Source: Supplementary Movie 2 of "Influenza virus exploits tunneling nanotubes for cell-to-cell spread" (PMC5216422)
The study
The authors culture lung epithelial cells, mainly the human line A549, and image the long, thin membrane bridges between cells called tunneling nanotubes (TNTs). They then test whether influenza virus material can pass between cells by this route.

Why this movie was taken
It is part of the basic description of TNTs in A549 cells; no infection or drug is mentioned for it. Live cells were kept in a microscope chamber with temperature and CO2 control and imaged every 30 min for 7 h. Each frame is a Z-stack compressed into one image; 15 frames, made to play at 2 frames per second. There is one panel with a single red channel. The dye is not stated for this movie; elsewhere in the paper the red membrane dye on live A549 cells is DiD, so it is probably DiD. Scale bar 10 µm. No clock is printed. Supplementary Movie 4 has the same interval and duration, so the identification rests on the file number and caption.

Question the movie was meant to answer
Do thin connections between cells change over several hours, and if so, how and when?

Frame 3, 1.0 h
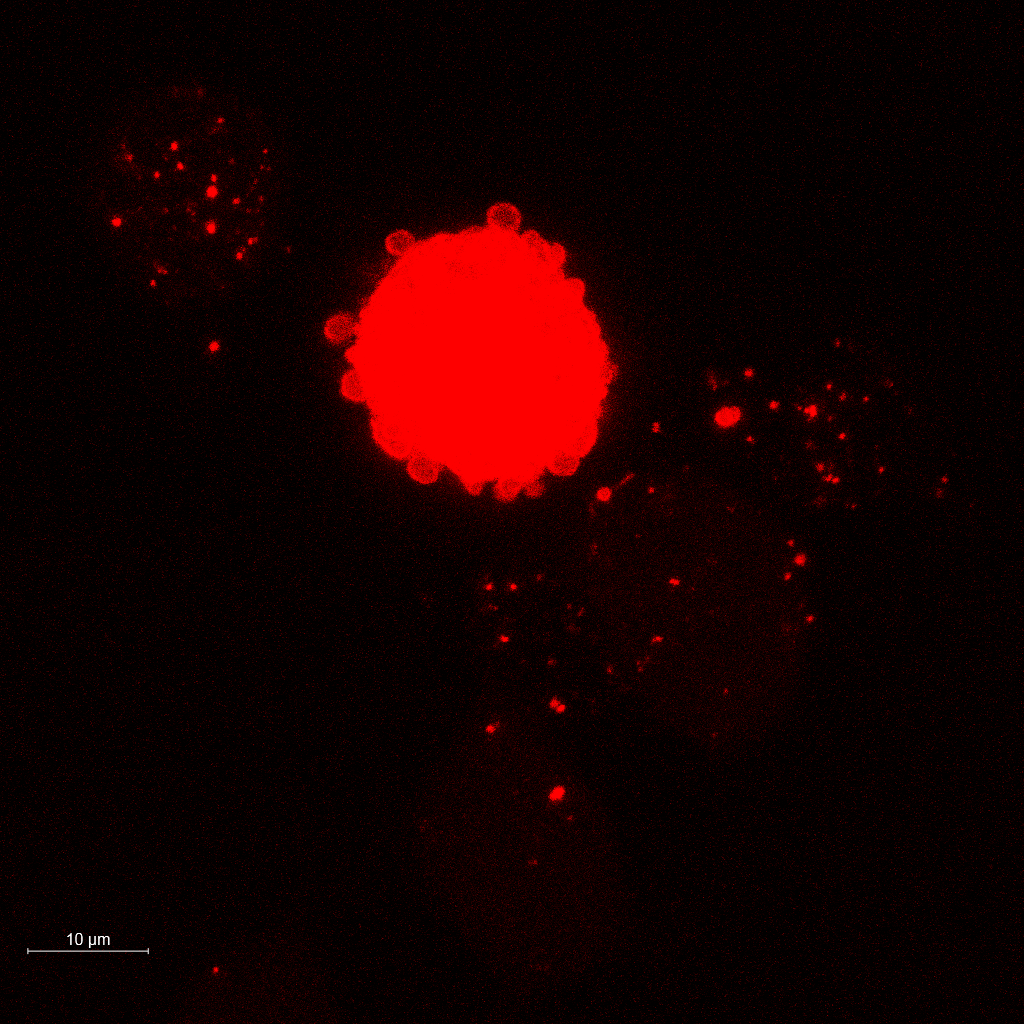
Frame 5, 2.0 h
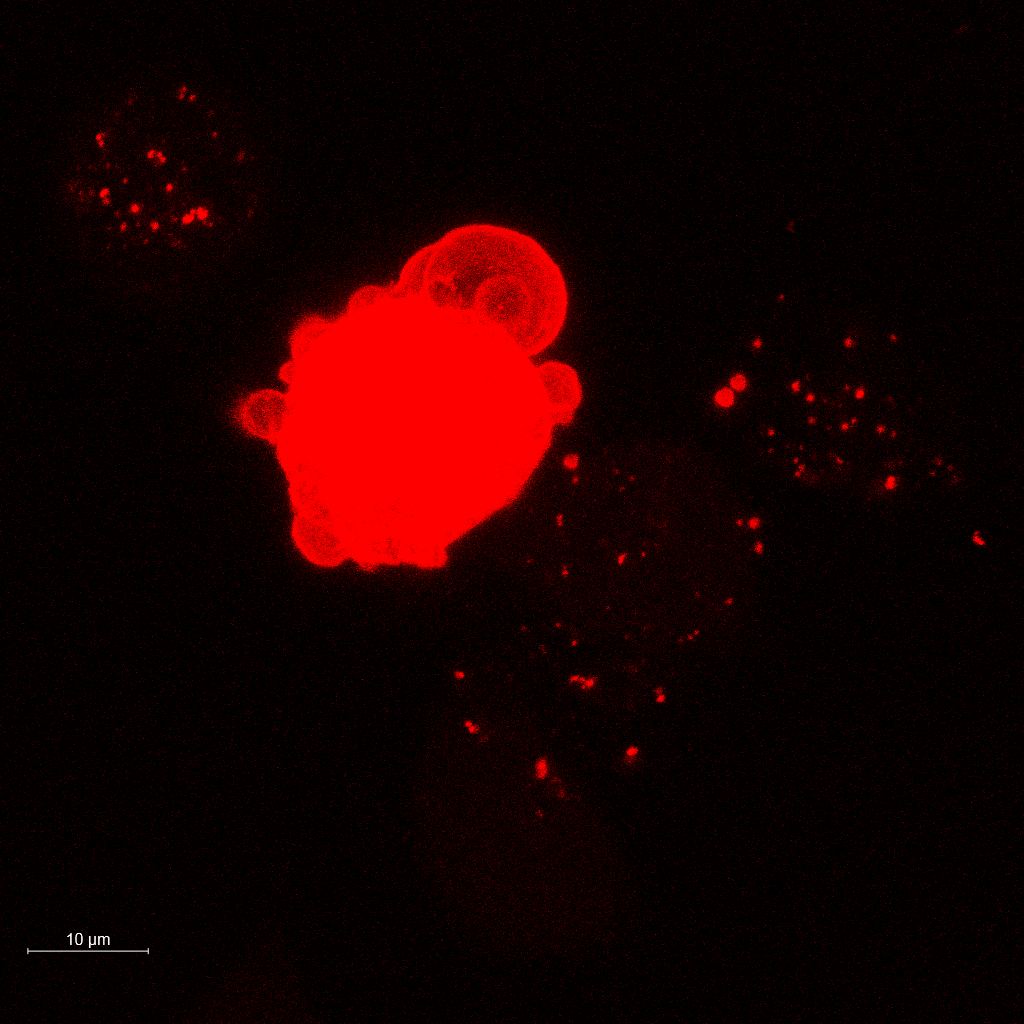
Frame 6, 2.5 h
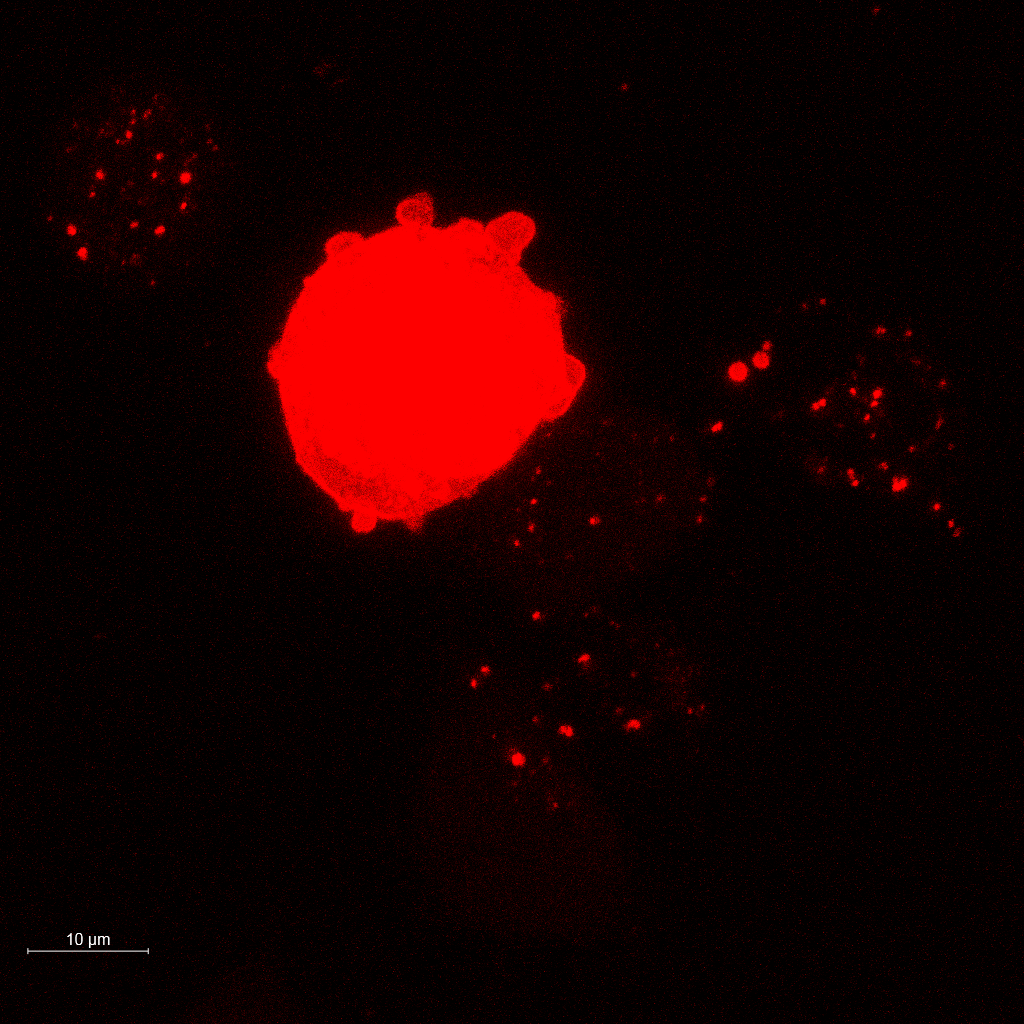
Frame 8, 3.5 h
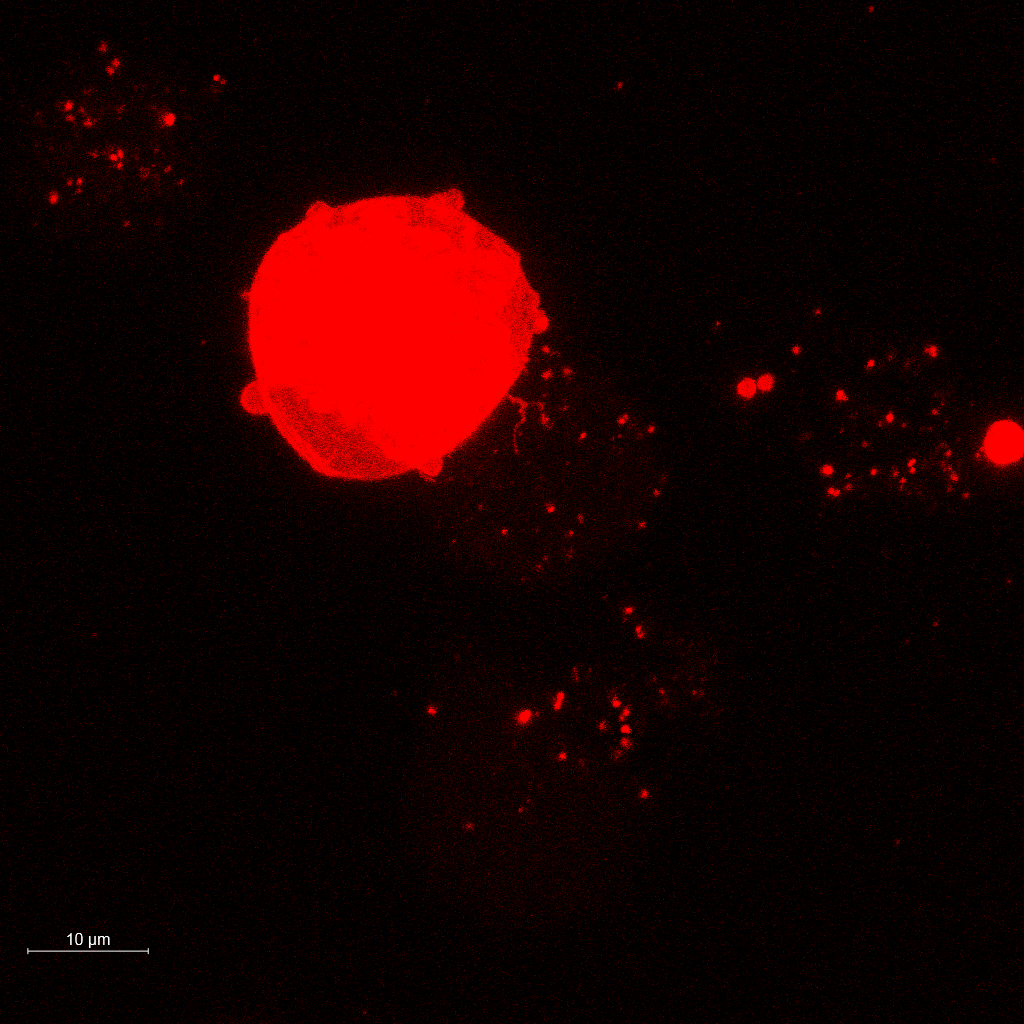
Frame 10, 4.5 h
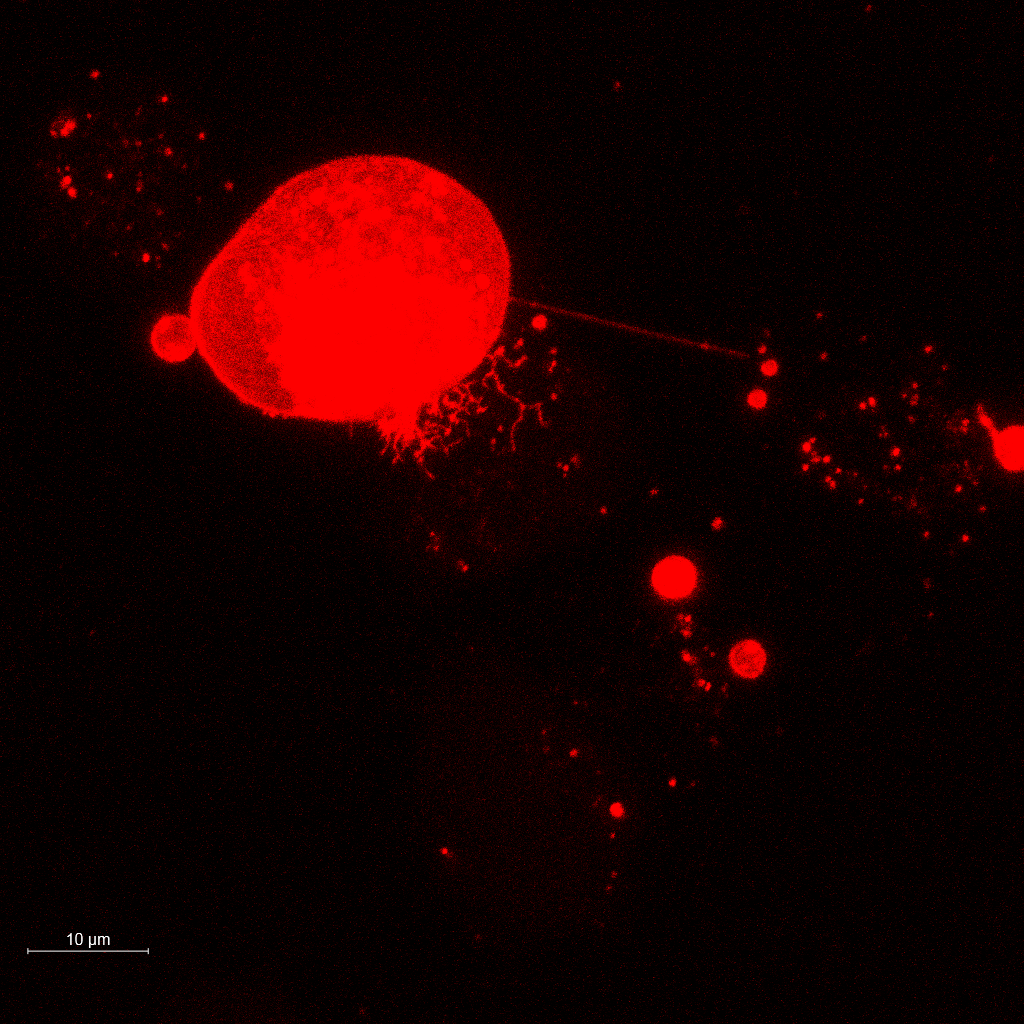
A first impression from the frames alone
The second long link ends at the remnants of the first pair, as if a docking site were reused. Seen: the swollen tips of the first pair stay at this neighbour's edge from 0.5 h. At 4.0 h the new straight process runs across the gap and its far end falls on one of these bodies, within what the sheet resolves. At 4.5 h it still ends close beside them. Most of the neighbour's edge was free, so meeting the old site by chance is possible but notable. Inference: the remnants could be adhesive patches, carrying donor membrane and adhesion molecules, that capture a later protrusion and make a contact easier to rebuild. Alternatives are that the remnants sit at the nearest point of the neighbour, or that a very thin strand survived and later thickened. The notes place the link beside the remnants but do not consider reuse of the site.

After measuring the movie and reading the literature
A new cell bridge briefly touches old debris
In one cell pair, a new thin bridge first ended exactly on a bead probably left by an earlier process, but in the next frame, half an hour later, it ended elsewhere and the beads had moved, so this movie does not show reuse of a fixed docking site.

A thin process that breaks can leave a bead of membrane on its partner. The first reader proposed that such beads guide the next bridge to the same place. This movie holds one new link in one cell pair, seen in two frames; its visible end touches a bead in one of the two. Depth, capture and adhesion could not be tested.

At the start, two processes from the bright cell reach towards a neighbour. Half an hour later only stubs remain, and two bright bodies sit at the neighbour's edge near the former tip positions. They persist to the end. Descent from the tips is a reasonable inference, not tracked continuously.

The Movie 3 file proved to be the same recording with green added, which shows the neighbour's outline. At 4.0 h the new straight link ends on the larger bead: its axis misses the centre by 0.08 µm. That part of the observation holds in projection.

At 4.5 h the larger bead has moved 1.8 µm down the flank, the smaller one 3.0 µm up, and the link's end 1.8 µm up, relative to the neighbour. The visible end lies on the neighbour's rim, 2.7 µm from the bead it had met and 1.0 µm from the other. Extended, the line would pass near the smaller bead, so a hand-over is conceivable. But the link did not stay with the bead it first met, and the beads mark no fixed site.

Between 7 and 18% of the facing edge lies as close to a bead as the link's end: modest evidence from one event chosen after viewing. Against simple proximity, the beads are not at the neighbour's nearest point. Against a reused contact, the tip that probably became the larger bead was not seen touching the neighbour at 0 h.

No surviving strand was found in seven frames from 0.5 to 3.5 h. Artificial lines show that straight strands of 20% of the link's brightness would have been seen, but not 10%. The cell bodies were never closer than 8.4 µm in a sampled frame.

The paper reports the link and shows 4.5 h in Supplementary Fig. 5b, without comment on the beads. The nearest paper opened describes large vesicles moving over neurons and eliciting filopodia. Reuse of a remnant by a nanotube was not found.

I judge a chance meeting on a shared flank most likely. Brief capture by a bead remains possible, untested and weakly supported.

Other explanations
1. A bead captured the process, then released it or handed it to B: about 13%. For: exact alignment at 4.0 h; B near the extended line at 4.5 h. Against: A and the link part within 30 min; visible end 1.0 µm from B; the tip from which A probably came was not seen touching the neighbour at 0 h; one event.
2. Surviving thin strand: about 10%. For: 30 min sampling; strands at 10% of link brightness would be missed. Against: half-length stubs at 0.5 h; 0 of 7 frames from 0.5 to 3.5 h contain a straight strand at 20% or more.
3. Link drawn out as touching cells separate: about 5%. For: the gap widened from 8.4 to 18.3 µm by 4.5 h, as the authors' wording suggests. Against: it was never below 8.4 µm in 15 of 15 sampled frames.
4. Overlap in projection, the link passing over or under A: cannot be tested; a possible component of the best explanation.
5. Beads at the strictly nearest point: rejected in 2 of 2 link frames; the nearest points are (720,309) and (732,325), near the upper corner.
6. Saturation or repeated frame: rejected; the line has different geometry in the two frames and is in both files. Other causes: about 2%.

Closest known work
Nearest: PMC8275823 (opened in passages). Large astrocyte vesicles adhere to and move over neuron surfaces and, at preferred sites, can elicit new filopodia. Same: mobile vesicle-like bodies on a recipient cell, linked to protrusions. Different: added vesicles on neurons; protrusions arise from the recipient. Left as new, but unproven: a bead left by an earlier process meeting a later process from its own donor.
PMC5216422 (source, opened): reports the link, not its relation to the beads.
PMC11473597 (opened in passages): migrasomes, about 2 µm, at tips or junctions of retraction fibres, can adhere to other cells and carry integrins; no capture of a later nanotube in passages read.
PMC10585809 (opened in passages): macrophage filopodial tip vesicles, 0.5-1.5 µm; no reuse of a docking site in passages read.
PMC13237313 (opened in passages): N-cadherin reinforces nanotube tip adhesion and aids docking; reuse of an old site not found in passages read.
PMC6627088 and PMC5565369 (opened in passages): nanotube inception and cytoneme contacts; no reuse of remnants in passages read.

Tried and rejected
Red puncta as the neighbour's edge: replaced by the green channel. Movie 3 as an independent repeat: same frames. Nearest-point explanation: rejected. Surviving strand: none found; an injection test then put the limit near 20% of link brightness, weaker than the tenth I first stated. Swapped bead identity: opened radius is consistent from 1.5 h; merged blobs at 1.0 and 5.0 h leave identity across those frames to size alone. Weak green along the link: not interpreted, crosstalk was not calibrated.

